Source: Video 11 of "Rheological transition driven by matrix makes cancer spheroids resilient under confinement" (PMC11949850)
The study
The authors grow clusters (spheroids) of human ovarian cancer cells in suspension and push them through a narrow microfluidic channel that imitates confined spaces in the peritoneal cavity. They compare lumenless "moruloids" (24-48 h culture) with "blastuloids" (7 days), which have a lumen and an outer coat of extracellular matrix (ECM).

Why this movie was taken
It shows the ECM-removed condition. OVCAR-3 blastuloids were treated with type IV collagenase (600 U, 24 h) to strip the ECM coat, then drawn through the PDMS channel by a pump in withdrawal mode at 1,000 µl/h. Single panel, transmitted light, no fluorescent marker. The methods give high-speed recording at 1,000 frames per second, 10x lens for the single-channel design, and 1 pixel = 1 µm in the original videos; this file may be rescaled. No clock or scale bar is visible in the frames supplied; playback speed and flow direction are not stated. Many file frames are repeats. More than one spheroid is in view.

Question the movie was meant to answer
What happens to the shape and integrity of ECM-removed spheroids as they enter, pass through and leave the narrow channel?

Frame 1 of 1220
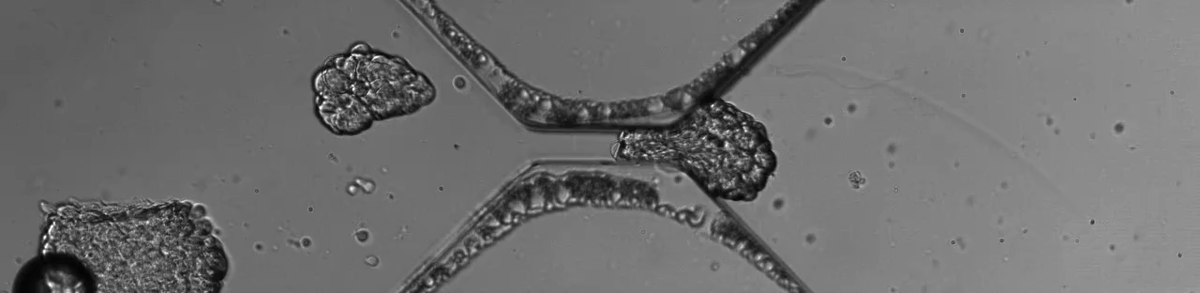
These are clusters of OVCAR-3 ovarian cancer cells, a laboratory stand-in for the spheroids that drift in peritoneal fluid and may have to squeeze through tight spaces to spread. Cadherin-based junctions, known from other epithelia, and cortical actomyosin hold such cells together and give the cluster stiffness and elasticity. Seven-day blastuloids normally add a fluid-filled lumen and an outer ECM coat; here collagenase has been used to digest that coat. The test is whether cell-cell adhesion and the cells' own mechanics are enough to let a cluster deform, stay whole and recover its shape.

One spheroid is already deformed at the constriction: a narrow tongue of cells fills part of the channel while a broad, rounded body remains in the wider chamber, and the two are still continuous. Because flow direction is not given, this could be a cluster being drawn in or one finishing its exit. On the other side, a smaller teardrop-shaped cluster has individual cells bulging from its surface, which fits loss of a smooth coat but does not prove it. A larger, blunt-sided cluster lies farther away. No lumen is clear in any of them; it may have collapsed or be hidden by overlying cells. A few small cells or fragments float free, of unknown origin.

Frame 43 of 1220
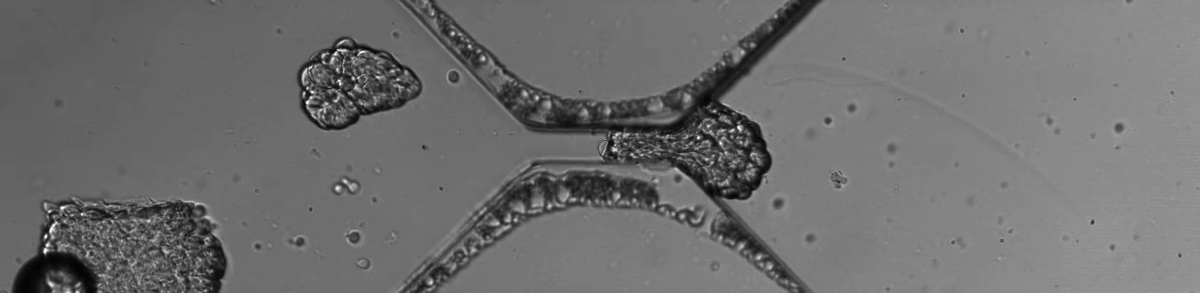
The spheroid at the constriction is being drawn in, which settles the direction left open earlier: free cells and fragments on both sides drift the same way, from the chamber holding its broad body toward the one holding the teardrop cluster. The tip of its tongue advances a little more than twice as far as its rear, so the cluster is lengthening as well as sliding. Entry also slows sharply: the tip's speed falls four- to fivefold within this interval. In other spheroids drawn into channels, a fast, largely elastic elongation gives way to slower viscous flow (PMC10045894), and this slowing probably has the same basis. The wide rear, pressed against the funnel walls, and wall friction would add resistance. Tongue and body remain continuous and no cells come away, so cell-cell adhesion is holding so far.

The teardrop cluster lies downstream and drifts away without rounding up, its bulging cells keeping the same neighbours. Its taper toward the channel could be deformation left from an earlier passage, but that passage was not seen. The large cluster stays put, probably stuck.

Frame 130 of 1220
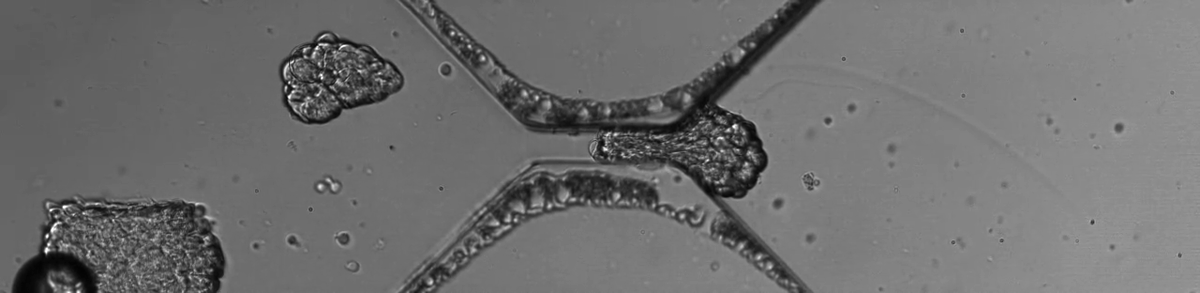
The spheroid is still creeping into the channel by stretching, with no sudden slip or break. Its leading tip again advances two to three times as far as its rear, so the cells are still being rearranged or elongated along the channel rather than sliding through as a rigid plug. The tongue stays continuous with the body and no cells detach, so adhesion continues to carry the load without an intact coat.

A small free clump upstream travels farther than the tip and closes on the spheroid's rear. Fluid is therefore probably leaking past the cluster: a tight plug creeping this slowly would nearly stall the wide chamber behind it. Such leakage would relieve some of the driving pressure, while wall friction and the cells' resistance to deformation slow entry.

Downstream, the teardrop cluster drifts with nearby free cells, its cell arrangement and taper unchanged. If that taper came from passage, recovery is slower than this interval; it may instead be its resting shape.

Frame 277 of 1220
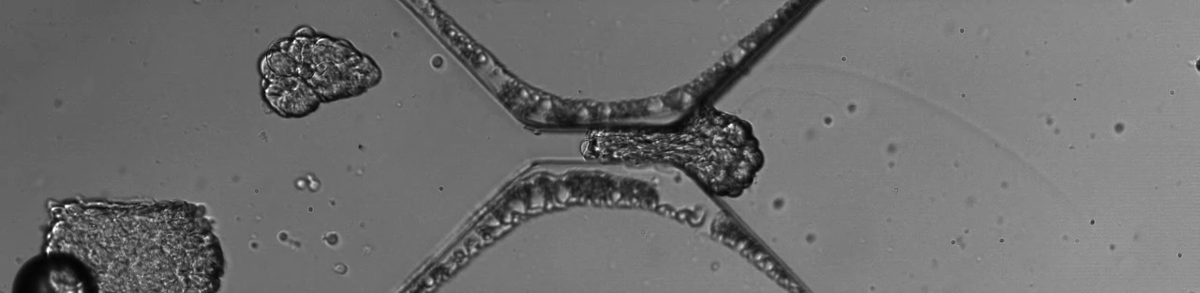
The spheroid is still being drawn in by stretching, but ever more slowly: its tip advances at about half the speed of the previous interval, its rear about half as far as the tip, and the tongue stays joined to the broad body with no visible tear or shed cell. Without an intact coat, cell-cell contacts still hold it together. A creep that keeps slowing under suction suggests a viscoelastic tissue meeting growing resistance, probably cells elongating and slipping past neighbours while a longer tongue rubs against the walls, though these frames cannot separate the two.

The free clump upstream now speeds up toward the rear, reaches the corner between spheroid and funnel wall, slips under the edge of the rear cells and is no longer visible. It may have been swept into a gap or lodged there. Its acceleration, while the rear hardly moves, strengthens the case that fluid is leaking past the cluster.

Downstream, the teardrop cluster moves with its neighbouring free cells, so the flow is carrying it passively. Its cells keep their bulges, boundaries and neighbours, and its taper does not relax.

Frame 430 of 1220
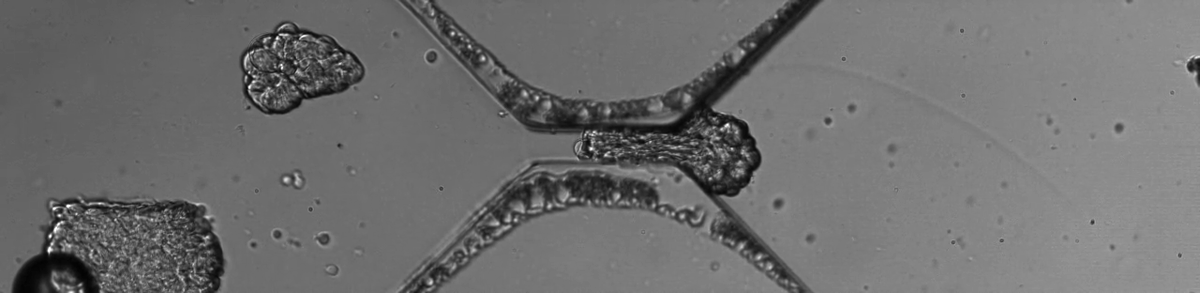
The spheroid keeps creeping into the constriction by lengthening. Its tip gains a short distance and its rear less than half of that, more slowly than before and with no slip or recoil. Cells in the tongue now look drawn into lengthwise streaks, while those at the rear remain rounded bulges. This suggests that suction is stretching or aligning cells as they enter, though individual boundaries are too faint to rule out neighbour slippage. A smooth, rounded bulge still caps the tip, either a cell or a bleb, and stays attached. Cell-cell adhesion is holding without an intact coat.

The teardrop cluster drifts about three times as far as the tip, although it lies in a much wider chamber. The tongue's advance cannot displace that much fluid, so this supports leakage past the spheroid. The cluster's bulges, neighbours and taper do not change, so no shape recovery is visible. Far upstream, another dark object has drifted into view and moves toward the channel.

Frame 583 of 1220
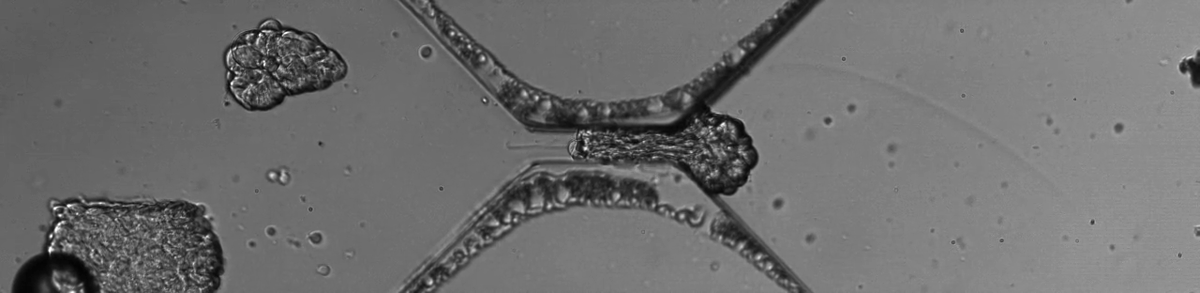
The spheroid is at its slowest: its tip gains about as little ground as in the previous interval and its rear less than half of that, while tongue and body stay joined. The new event is at the tip. Late in the interval a short, hooked filament pokes out beside the leading bulge, and its front runs along the channel tens of times faster than the cells advance, drawing a fine, straight thread behind it that still reaches the tip. It is much too thin to be a cell. Fluid leaking past the cluster is probably carrying soft material out of the leading end: residual matrix, DNA or contents of a damaged cell, debris from the clump that vanished at the rear, or possibly a membrane tether. Since no cell leaves and the tongue keeps its outline, this does not amount to loss of integrity.

Downstream, the teardrop cluster keeps drifting with nearby fragments, its cell boundaries, surface bulges and taper unchanged. A speck at its surface is being drawn out on a fine stalk. It shows no measurable relaxation, and its shape may simply be its resting form.

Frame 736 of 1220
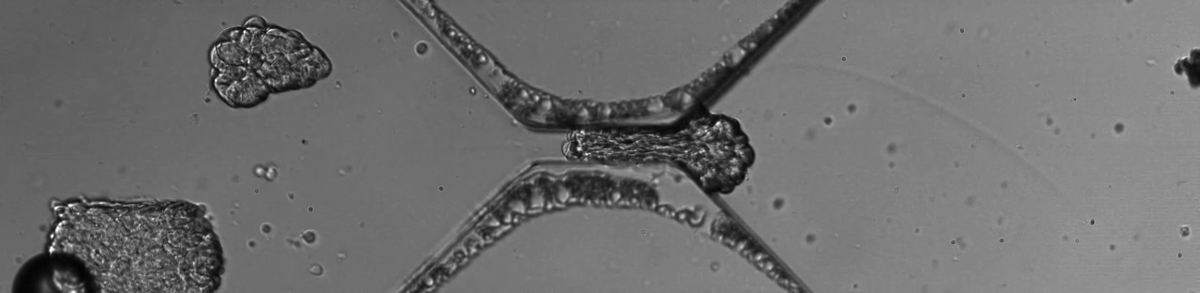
The spheroid is still being drawn in by slow stretching. Its tip gains only slightly more ground than before and its rear about half that, while tongue and body stay joined and no cell comes away. The lengthwise streaks in the tongue and the rounded cells at the rear persist, so strain probably remains concentrated where cells enter the channel.

The front of the fine thread runs out of the channel mouth, slows as the chamber widens, broadens and fades, and its trailing part no longer clearly reaches the tip. Small specks follow the same slowing course, so the thread behaves like loose material carried by leaking fluid rather than a tether held taut by the cell. The leading bulge neither recoils nor detaches, so the thread carried little of the cluster's load. Its composition, whether residual matrix, DNA or cell contents, is unknown.

Downstream, the teardrop cluster drifts two to three times as far as the tip, in step with a neighbouring pair of free cells. Its cell boundaries and taper are unchanged, so there is still no sign of shape recovery.

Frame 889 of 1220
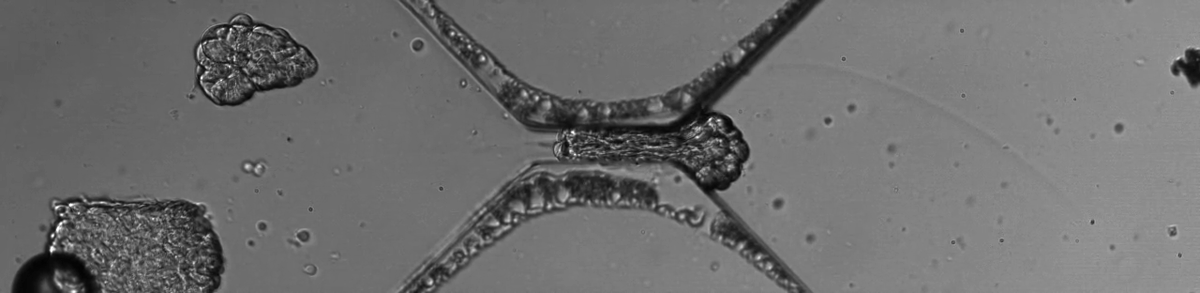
The spheroid is still entering by slow stretching, now a little faster: its tip gains somewhat more ground than in the previous interval and its rear about two-thirds of that. The rounded rear cells and the streaked tongue stay continuous and no whole cell is seen to leave, so adhesion still bears the load and the wide rear still limits entry.

The leading end releases material again. A small dark particle appears ahead of the tip, a second fine strand follows it out, and both drift away and slow outside the channel, the strand fading as it spreads. A third strand starts at the tip as the interval ends. These are successive strands, not the first one coming back into view, so soft material is leaving in pulses, carried by fluid that leaks past the cluster. It could be digested matrix, DNA, cell contents or debris from the captured clump.

Downstream, the teardrop cluster carries a small speck on a very fine stalk, which has slowly lengthened since it first appeared, so the surface material is being drawn out; its composition is unknown. The cluster's cell boundaries, neighbours and taper remain unchanged, so there is still no visible shape recovery.

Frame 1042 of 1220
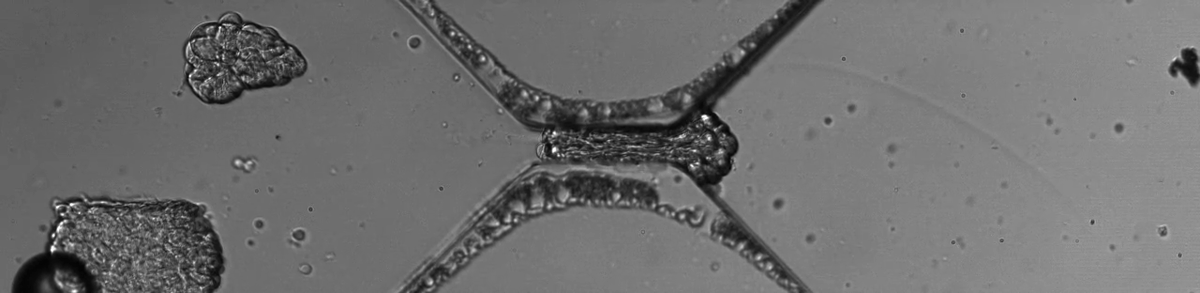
The spheroid is passing from slow stretching toward full entry, because its wide rear is now giving way. Tip and rear both advance about twice as fast as before, the rear still covering roughly two-thirds of the tip's distance, so the body keeps lengthening. The rear body narrows as lengthwise streaks extend farther back into it, so cells are probably elongating and sliding inward. As less bulk remains to be reshaped at the entrance, resistance should fall, which would explain this quickening.

The leading end releases its largest pulse yet: several strands and a small particle, then a thicker plume with a rounded front that breaks into granular debris and drifts out ahead of the leading bulge. This may be matrix remnants, cell contents from a damaged cell, or debris from the captured clump, so minor damage cannot be excluded. The rearmost cells keep their bulges and order and the tongue stays continuous, so adhesion is still holding.

At the rear, a soft-edged lump begins to show on the funnel wall from beneath the retreating cells, where the free clump disappeared. The teardrop cluster, unchanged in shape, now drifts less far than the tip, reversing the earlier comparison.

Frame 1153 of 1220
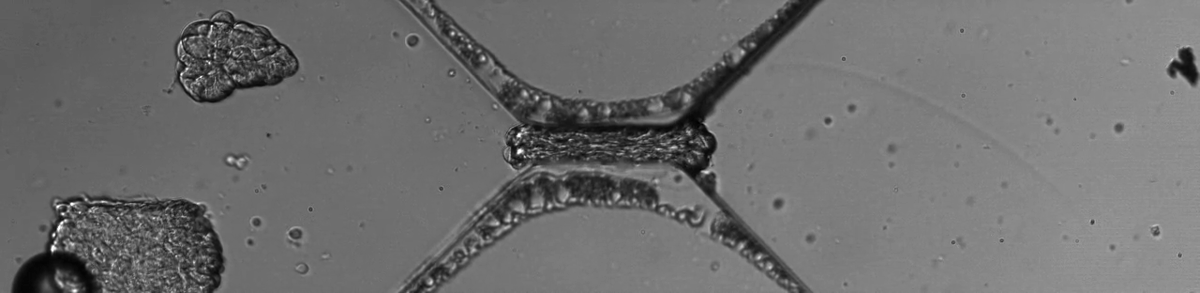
The spheroid is now leaving and entering at once. Its leading cells emerge from the channel and bulge into a slightly wider, rounded cap, while its rear shrinks into the inlet, so the body spans the constriction like a dumbbell. Both ends speed up late in the interval. The tip gains roughly one and a half times the rear's distance, so the cluster is still lengthening. The streaks reach almost to the rear, where only a few rounded cells remain, consistent with cells elongating as they are pulled in. The cap probably reflects release from wall confinement plus cortical tension and stored elastic strain, but this is only the start of any recovery.

As the rear withdraws, a small lump remains on the funnel wall with a gap opening beside it. It may be the free clump that vanished at this side earlier, or a cell peeled off by wall adhesion, so minor shedding cannot be excluded. The main body stays continuous. The teardrop cluster keeps its shape.

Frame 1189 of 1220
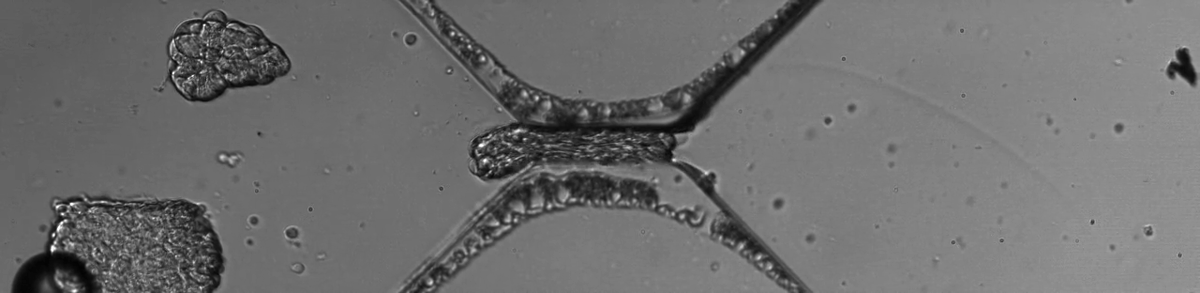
The spheroid has switched from stretching to sliding: tip and rear now cover about the same distance, so it moves at nearly constant length, and both accelerate through the interval. With almost all of the wide rear inside, little tissue remains to be reshaped at the inlet, so wall friction is probably the main remaining resistance. The cells within the channel keep their lengthwise streaks.

Past the exit, the leading cells form a longer, rounded lobe, wider than the channel and angled to one side. Cortical tension and stored elastic strain probably drive this widening, but recovery is only partial.

At the rear, a dark, tapered strand is drawn out between the spheroid's corner and the lump on the funnel wall. This suggests the lump is adherent to both, though whether it is a spheroid cell or the captured clump remains unclear. A pale, smooth bulge also appears behind a rear cell, possibly a bleb or an out-of-focus cell. The main body stays intact.

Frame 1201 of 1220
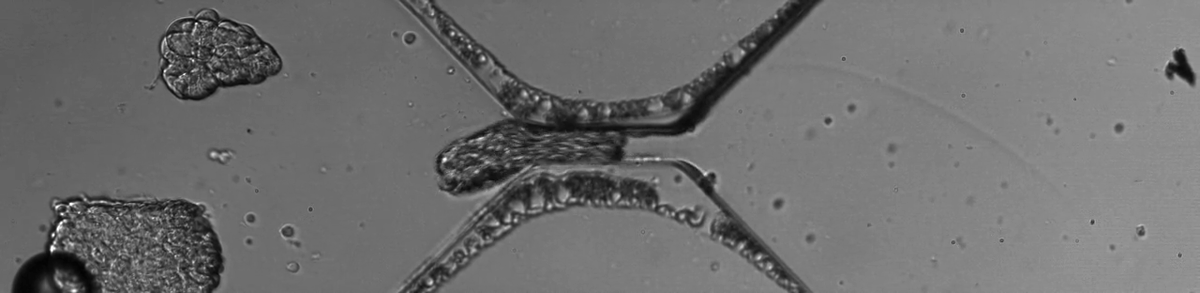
The spheroid has begun shortening as it leaves: its rear travels about one and a half times as far as its tip, reversing the stretching seen during entry. The whole rear is now inside the channel and both ends keep accelerating, as expected when less of the body rubs against the walls. Emerging cells spread into a broader, longer lobe, and their streaks fan out and shorten beyond the exit while those still confined stay lengthwise. Stored elastic strain and cortical tension probably drive this widening, helped by cells piling up behind a slower front. Recovery is still partial.

The smooth bulge at the tip becomes hard to see; it may have retracted, flattened or turned out of view.

The rear leaves material behind on both walls. The dark strand parts from it and stays on the inlet wall as a wedge ending in the lump. On the opposite wall the pale bulge behind the rear cell is pulled into a thin sheet that remains as a lining. This could be membrane or matrix from the surface cells, flattened cells, or remains of the captured clump, so wall adhesion probably strips a little from the outside. The main body stays whole. The teardrop cluster is unchanged.

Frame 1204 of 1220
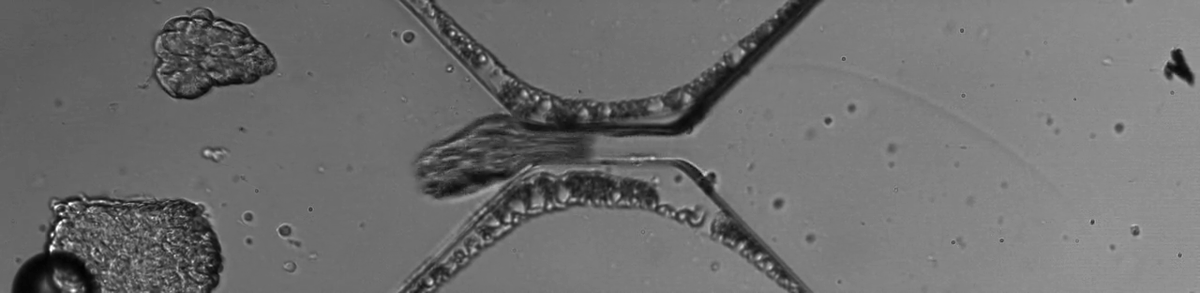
The spheroid is now shooting out of the channel. Both ends move more than twice as fast as in the previous interval, and the rear again travels about one and a half times as far as the tip, so the body keeps shortening as it slides. As cells clear the walls, the contact length that generates friction falls while suction persists, so release probably feeds on itself. The teardrop cluster and the free cells beside it also jump forward together, showing that flow through the constriction rises as the plug gives way.

The emerged lobe grows longer but hardly wider, and the cluster remains elongated, so recovery is incomplete. The sharper lengthwise streaking and soft rear edge are largely motion blur, so they do not show further cell stretching.

The rear stays blunt and joined to the body, with no whole cells seen trailing behind; blur could hide small losses. The lump, the dark wedge beside it and the lining on the opposite wall stay where the spheroid left them.

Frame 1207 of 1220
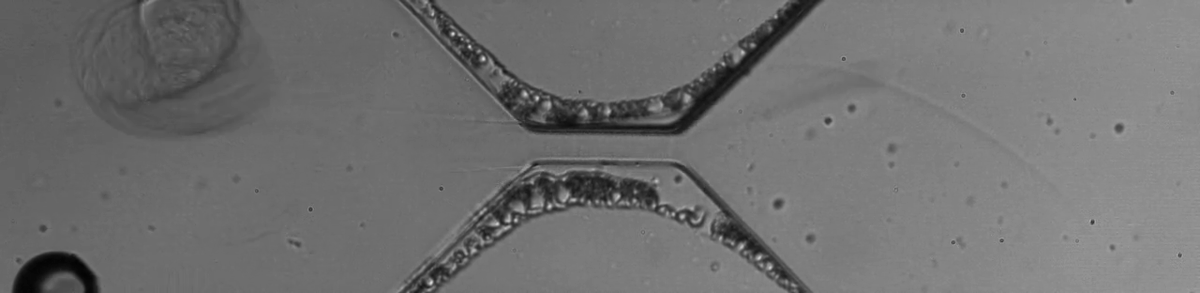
The spheroid has cleared the constriction, which ends the slow plug phase: after creeping for most of the movie, it leaves within two or three frames. Once the last confined cells lost wall contact, friction probably collapsed and the pent-up suction was released as a burst of flow. The teardrop and large clusters are also gone from their earlier places. The walls are now bare: the lump, the dark wedge and the lining left on both sides have been swept away together. They were therefore deposited material, only weakly held, whether from the spheroid's surface or the captured clump.

A pale, overlapping outline of a cell cluster now lies downstream. Its smeared, multiple edges suggest fast movement or tumbling, so it could be the released spheroid or one of the displaced clusters, and neither its shape recovery nor its integrity can be judged.

No cell mass remains in the channel. Fine threads trail downstream from both exit corners, possibly the last of this wall material, although flow streaks are not excluded.

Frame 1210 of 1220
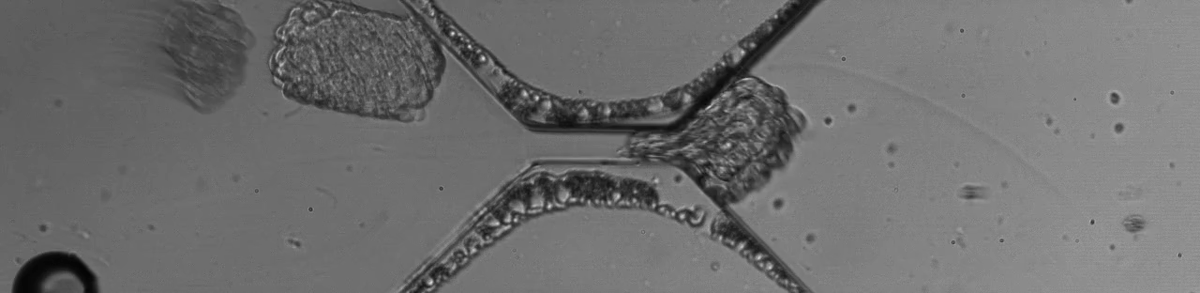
A second spheroid has now reached the inlet and is already being deformed. The channel was empty in the previous frame; now a short tongue of cells fills its first part while the broad body is wedged against both funnel walls. Cells in and near the tongue appear to converge toward the channel, although motion blur exaggerates their streaking, whereas those at the rear still bulge individually. Fast flow after the first plug cleared probably carried this spheroid in and pressed it into the funnel, so its first deformation is much quicker than the earlier creep. It remains continuous, with no visible tear, so cell-cell adhesion survives this abrupt loading.

Downstream, a blunt-ended, straight-sided cluster with a bumpy cell border now lies near the exit wall, beside the main stream. Its outline covers about one and a half times the area the first spheroid had, and it has the width and flat side of the large cluster present from the start. It is therefore probably that cluster, torn loose by the burst and carried here, perhaps by fluid circulating beside the exit jet. The released spheroid cannot be identified and has probably left the view. A farther cluster is too motion-blurred to judge.

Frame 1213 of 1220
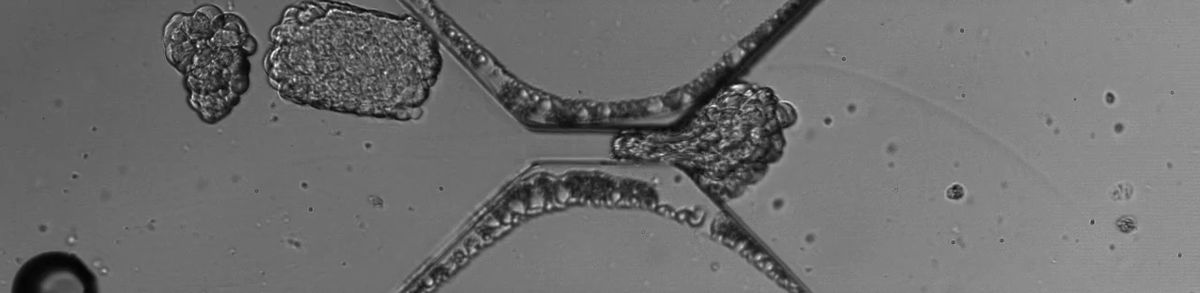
The second spheroid has plugged the inlet, returning the system to slower stretching. Objects smeared by motion in the previous frame, the far downstream cluster and the free cells upstream, are now sharp, so flow has probably dropped as the spheroid closes off the channel. Its tip gains roughly twice as much ground as its rear, the same lengthening pattern as the first spheroid. The tongue now ends in a rounded cap and stays joined to the body. A rounded cell bulges from the rear but remains attached, so adhesion holds without an intact coat.

Downstream, the far cluster proves to be a grape-like, tapered group of bulging cells, close in size to the teardrop cluster and probably the same one turned around; it survived the burst of flow as one piece. The blunt cluster beside it, now sharp, shows the flat side expected of the large cluster. Neither looks like the first spheroid, so its shape recovery after exit remains unproven.

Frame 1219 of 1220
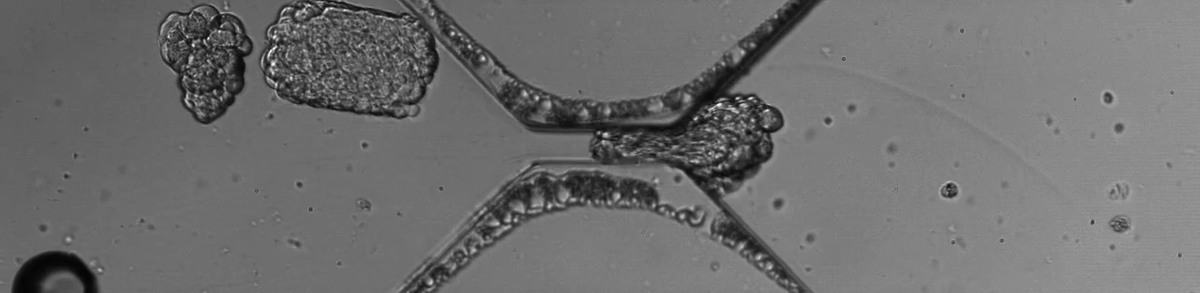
The second spheroid keeps entering by stretching, and it is already slowing. Its tip advances one and a half to two times as far as its rear, so lengthening continues. The body narrows and lengthwise streaks reach farther back from the inlet, so cells are probably elongating or slipping past neighbours as they converge on the channel. Rear cells remain rounded, and the single bulging cell stays attached. Cells against one funnel wall lag slightly, perhaps through friction or adhesion. No cell is lost, so cell-cell adhesion again holds without an intact coat.

With its tip equally deep in the channel, this spheroid moves about five times faster per frame than the first did when the movie opened. It is not smaller: its outline is slightly larger. It may be softer, be driven by a higher pressure, or be caught earlier in an entry that slows with time, as the first one's did.

The two downstream clusters drift slowly away together with unchanged shapes. The movie ends with this spheroid mid-passage and the first one's recovery unproven.

